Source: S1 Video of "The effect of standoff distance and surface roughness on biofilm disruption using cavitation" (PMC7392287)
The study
The authors grow Streptococcus sanguinis biofilms for 7 days on plastic coverslips (Thermanox) and titanium discs of different roughness, then run a dental ultrasonic scaler tip in water near them without touching, using high speed imaging and image analysis to test how roughness and tip distance matter.

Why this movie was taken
It compares all surfaces and distances side by side. Biofilms were fixed, stained with crystal violet and held vertically in water. Rows: (a) rough sandblasted Thermanox, Ra about 3.5 µm; (b) smooth Thermanox, 0.02 µm; (c) rough sandblasted, acid-etched titanium, about 2 µm; (d) smooth machined titanium, 0.18 µm. Columns: tip 0.5, 1 or 2 mm from the surface. Coverslips are in bright field, titanium in reflected light; greyscale. Grey/black is biofilm, white is bare surface, but smooth titanium has uneven reflections. The tip is at the right side of each panel. Scaler at medium power for 2 s. Filmed at 500 frames per second; the printed clock runs 0.0 to 1.9 s over 20 frames, about 0.1 s apart. No scale bar.

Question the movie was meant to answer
What happens to the biofilm over time during scaler operation, where, and does it differ with surface or tip distance?

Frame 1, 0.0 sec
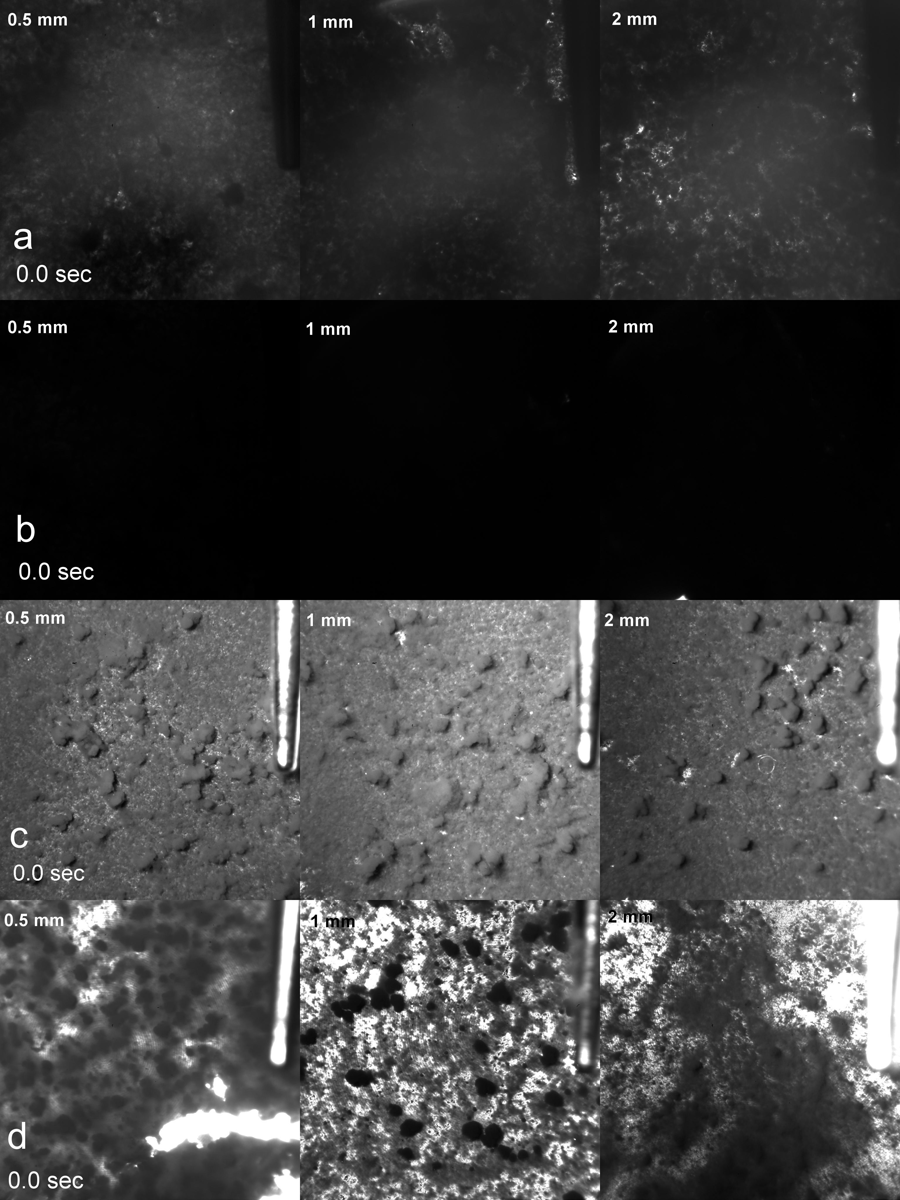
Streptococcus sanguinis, an early colonizer of teeth, has built seven-day biofilms here: cocci, typically in chains, held to each other and to the surface by adhesins and a matrix of polysaccharide, protein and extracellular DNA. Because the cells are fixed, they cannot respond, and fixation may have stiffened the matrix, so any loss will be mechanical failure of cohesion (within the film) or adhesion (to the substrate). The vibrating tip should create cavitation bubbles whose oscillation and collapse drive jets and shear. The experiment asks whether those forces can break the film without contact, and whether distance or sheltering roughness matters.

The films appear still attached, with no bubble cloud yet visible around the tips. On smooth Thermanox the stained film blocks nearly all transmitted light, implying thick or continuous growth, whereas rough Thermanox already lets light through small gaps, most at 2 mm. Rough titanium carries a nearly continuous lawn studded with mounds, probably larger bacterial aggregates. Smooth titanium starts unevenly: dense clusters at 0.5 mm with a bright streak below the tip, a porous network with compact round aggregates at 1 mm, and patchy cover at 2 mm, although uneven reflection makes its bare area uncertain. These unequal starting points mean each film is best judged against itself.

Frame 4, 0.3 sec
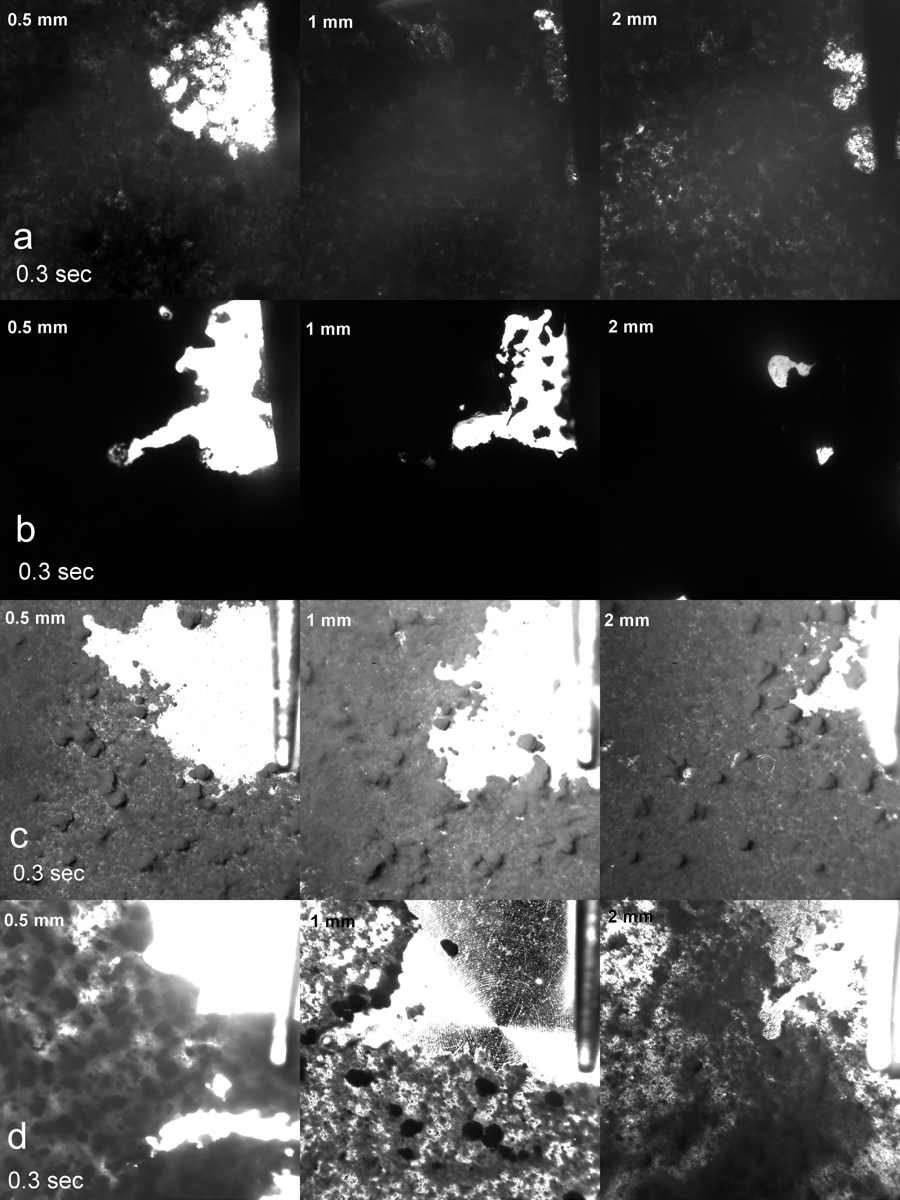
Most of the biofilms fail mechanically within the first tenth of a second, mainly beside the vibrating tip. Bare surface opens almost at once on smooth Thermanox and both titanium surfaces; at 0.5 mm on rough Thermanox it begins as a small spot and spreads by 0.2 s. The pace then differs. Rough titanium at 0.5 mm clears about 16% of its field by 0.1 s and then slows, whereas smooth Thermanox at 0.5 mm keeps clearing about 5% per tenth, and rough titanium at 1 mm loses most between 0.2 and 0.3 s. On rough titanium, separate holes merge into the main clearing, suggesting many local ruptures rather than one peeling sheet, while some mounds survive at its edge and inside it. On smooth Thermanox, an arm of clearing reaches outward at 0.5 mm with a rounded, probably bubble-filled end, and islands of film persist at 1 mm.

Removal is mostly weaker at 2 mm, as expected if cavitation forces fade with distance, but rough Thermanox at 1 mm barely changes while its 2 mm film opens small gaps. On smooth titanium at 1 mm, the dark sector with concentric grooves is probably exposed machined metal; the film below it first has a smooth, thick edge, so its margin may have folded back.

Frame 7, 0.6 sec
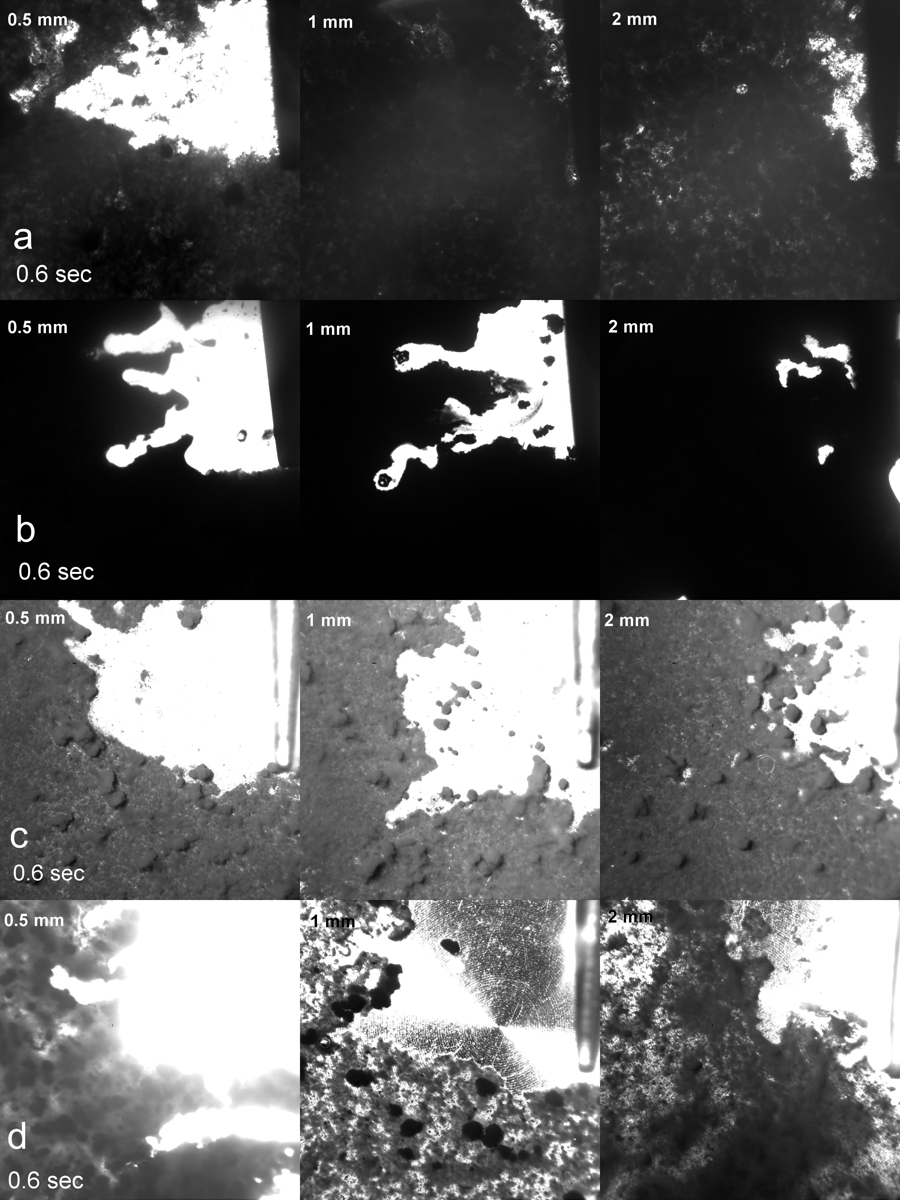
The biofilms keep failing at the edge of what is already cleared, and bubble clusters now seem to drive this on smooth Thermanox. At 0.5 and 1 mm, narrow channels cut into intact film, several ending in a rounded head that holds a dark, bubbly cluster. Bubbles pulsating against the film probably erode it locally, which explains fingers better than uniform shear would. The lower channel at 1 mm is cut off from the main clearing by 0.6 s. At 2 mm the first hole narrows while a new opening tears nearer the tip, so loosened but cohesive film has probably shifted back over bare plastic as the total clearing grew.

On rough titanium at 1 mm, a clearing curls around an island of film by 0.4 s; its thin lawn then goes, leaving mounds. Their resistance is not absolute: the largest mound left standing near the tip is torn off between 0.5 and 0.6 s. Rough Thermanox at 0.5 mm opens into a wide wedge, and its small gaps at 2 mm join into a strip along the tip, while at 1 mm it still hardly clears. Smooth titanium loses most at 0.5 mm, and its 1 mm lower border barely advances.

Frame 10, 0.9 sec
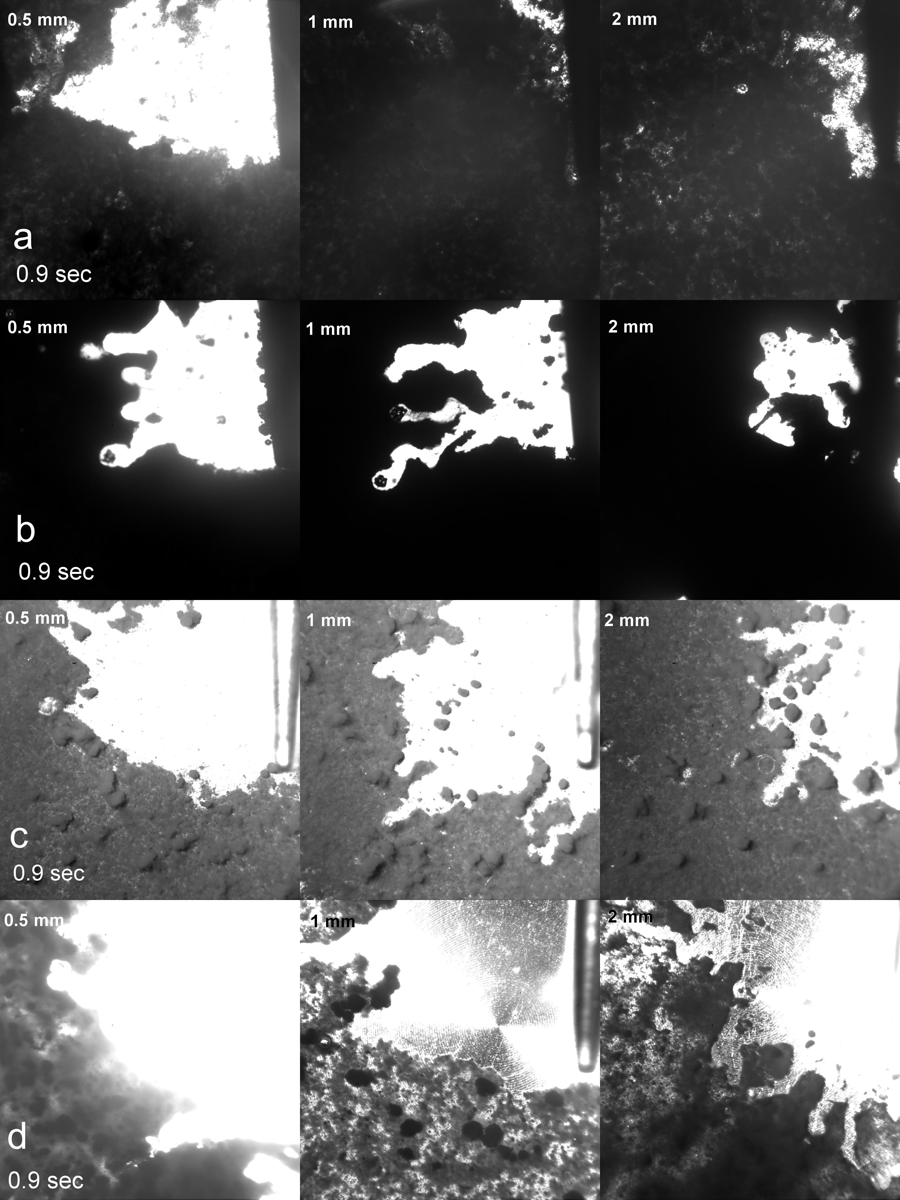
The biofilms are now losing the film between earlier channels, and the 2 mm films on the smooth surfaces speed up, so distance there partly delays removal rather than preventing it. On smooth Thermanox at 2 mm the cleared area quadruples, though it is still only about a third of that at 0.5 mm: the upper holes merge by 0.7 s and the clearing widens, while a separate lower hole nearly closes by 0.9 s, again suggesting loosened film shifting over bare plastic. At 1 mm a third channel opens with a bubble cluster at its head, supporting bubble-led erosion, and the cut-off lower channel rejoins the clearing. Smooth titanium at 2 mm loses film along branching channels that isolate islands, probably by the same mechanism.

On rough titanium, most remaining mounds stay fixed while thin lawn between them goes, so their adhesion still holds. Rough Thermanox sheds remnants inside the 0.5 mm wedge but barely changes at 1 and 2 mm. On smooth titanium at 1 mm, one large aggregate detaches by 0.7 s and film beyond the upper part of the clearing is lost, but the lower border hardly advances; the dark sector brightens without changing shape, as reflection from exposed metal would.

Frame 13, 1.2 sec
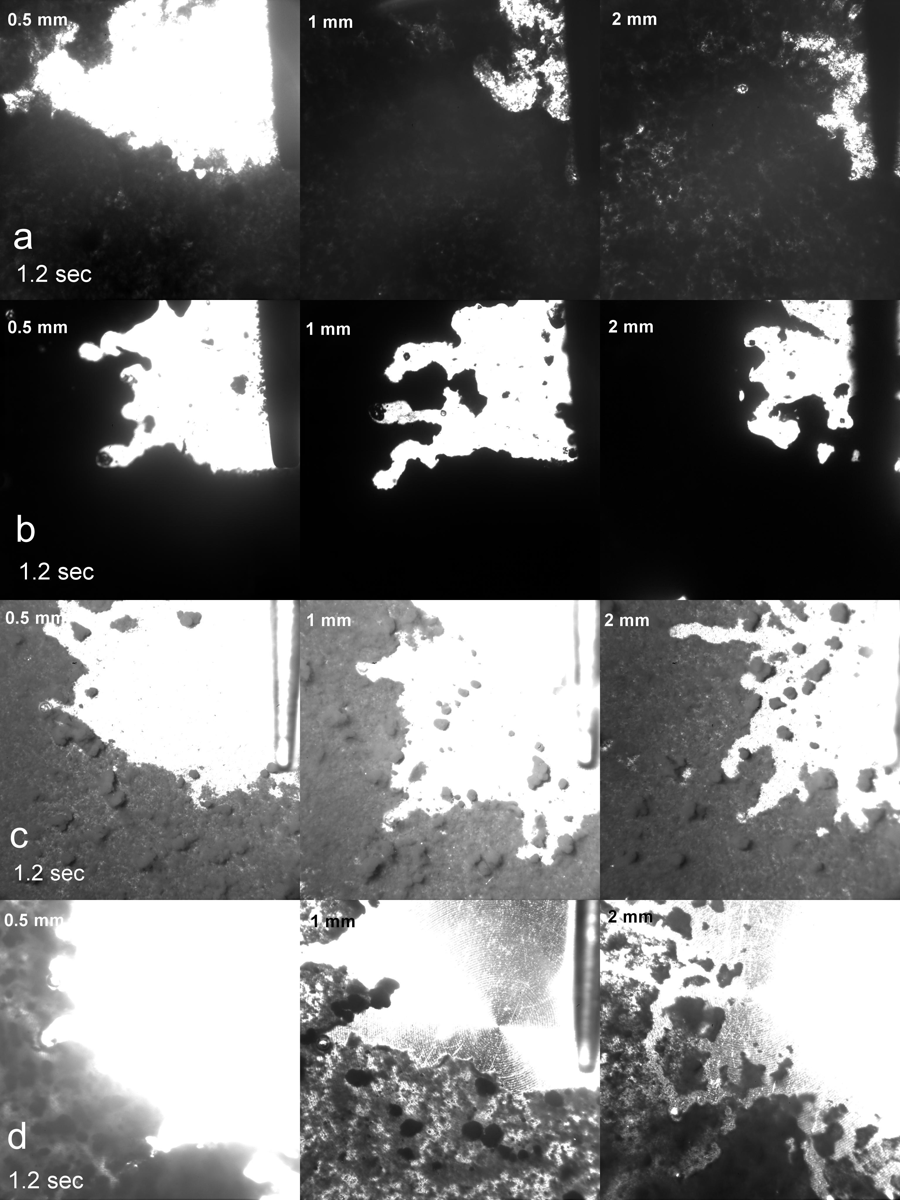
The rough Thermanox film at 1 mm, which had resisted, now gives way. Cleared patches spread along the tip by 1.1 s, then a curved arm cuts outward by 1.2 s. Its earlier stability was therefore a delay, perhaps until bubbles reached or weakened that film; the 2 mm film still barely changes.

On rough titanium at 2 mm, a narrow channel extends into intact lawn by 1.1 s while most large mounds stay anchored. This path fits a travelling bubble cluster better than broad shear, although no cluster is clear at its head. On smooth titanium at 2 mm, channels join around islands, whose film then breaks up; the 1 mm lower border stays nearly fixed.

On smooth Thermanox at 1 mm, the middle channel darkens at 1.1 s and reopens by 1.2 s, with bubbles at its head. At 2 mm the lower hole that closed at 0.9 s reopens at 1.1 s in the same place with almost the same outline. Fixed cells cannot regrow, so loosened, still cohesive flaps probably swung over bare plastic and back: adhesion failed there before cohesion. Another opening appears near the tip at 2 mm, and a broad one tears above the main clearing.

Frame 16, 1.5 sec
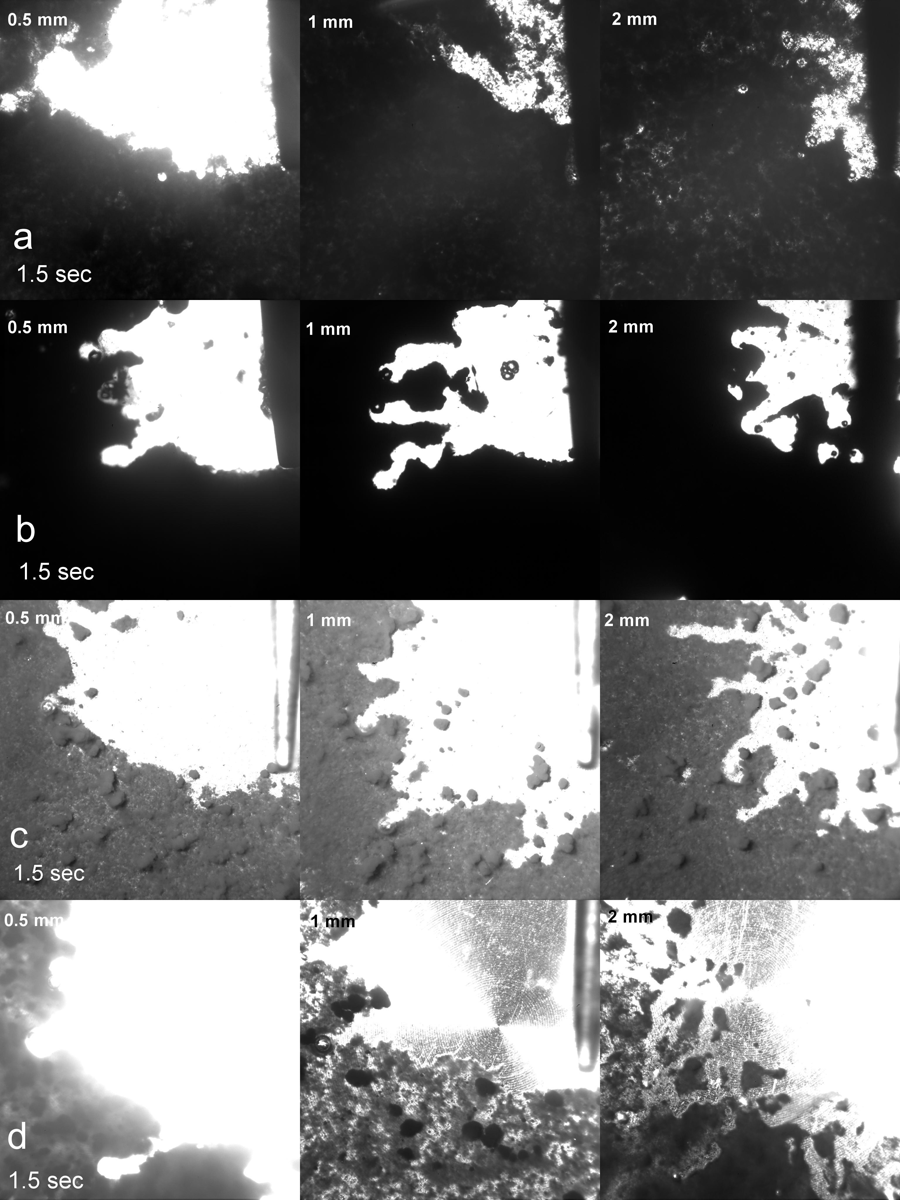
The biofilms now fail mainly along narrow channels while most of the main clearing borders stall, probably because damage needs a bubble cluster at the film edge. On rough titanium, a new channel opens between mounds at 2 mm by 1.3 s and another cuts into lawn at 1 mm, yet the long upper 2 mm channel nearly stops. The flanking mounds stay, but at 0.5 mm an isolated mound that had stood inside the clearing is mostly torn away at 1.5 s.

On smooth Thermanox at 0.5 mm, film between two channels moves off the plastic at 1.3 s, then dark, bubbly material covers much of that gap again at 1.5 s, close to the earlier film edge. A loosened flap carrying bubbles probably swung back. At 1 mm a cluster sits over bare plastic, so clusters also occur away from film. At 2 mm, the film bridging the lower opening changes shape and the gap reopens by 1.5 s. Smooth titanium at 1 mm shows the same looseness: its lower margin draws back into a smooth, dark edge at 1.4 s and lies flat again at 1.5 s.

Rough Thermanox at 1 mm loses a longer diagonal strip, but at 2 mm only a small patch. Smooth titanium at 2 mm sheds more of its islands.

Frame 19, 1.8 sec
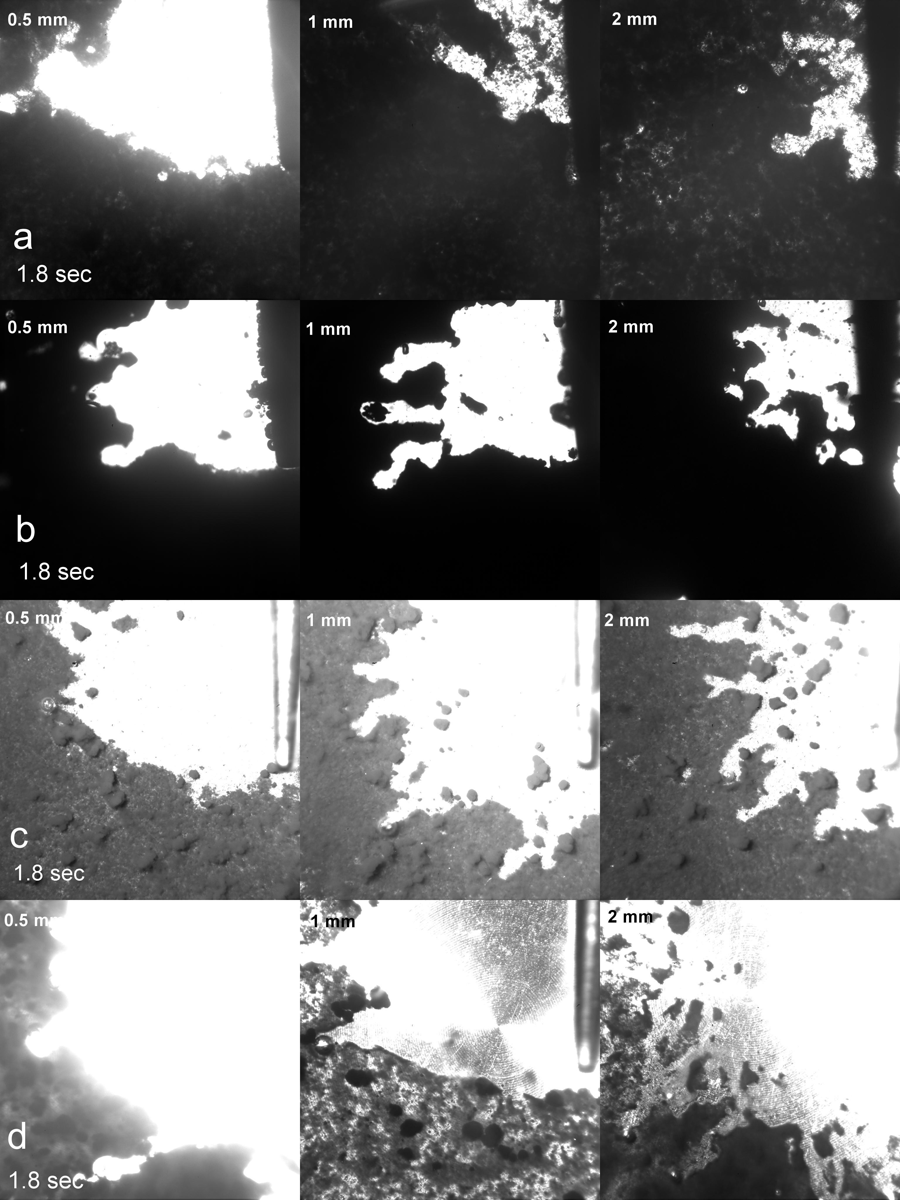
Loosened margins now move most visibly, so a stalled border does not mean firm adhesion. On smooth titanium at 1 mm, the lower border draws back between 1.7 and 1.8 s, leaving a fairly straight, smooth, dark edge and hazy patches above it. The same margin folded and returned earlier, so this may be film curling back as well as film lost. Its 2 mm film sheds more islands. On rough titanium at 0.5 mm a piece of the far margin likewise draws in at 1.6 s and spreads out again at 1.7 s. Rough Thermanox at 2 mm opens a sideways arm near the tip's end.

On smooth Thermanox at 0.5 mm, the bubbly material that had re-covered the gap at 1.5 s clears again by 1.6 s, and the gap extends farther with a cluster at its new head. This fits bubble-led removal, but much of the change is a flap moving rather than fresh loss. At 1 mm the middle channel darkens once more at 1.7 s and reopens at 1.8 s around a cluster, and a film fragment separates from its neighbouring island by 1.7 s but stays nearby, so it is probably still attached. At 2 mm, openings narrow again as loosened film probably shifts. The mounds on rough titanium are mostly still anchored.

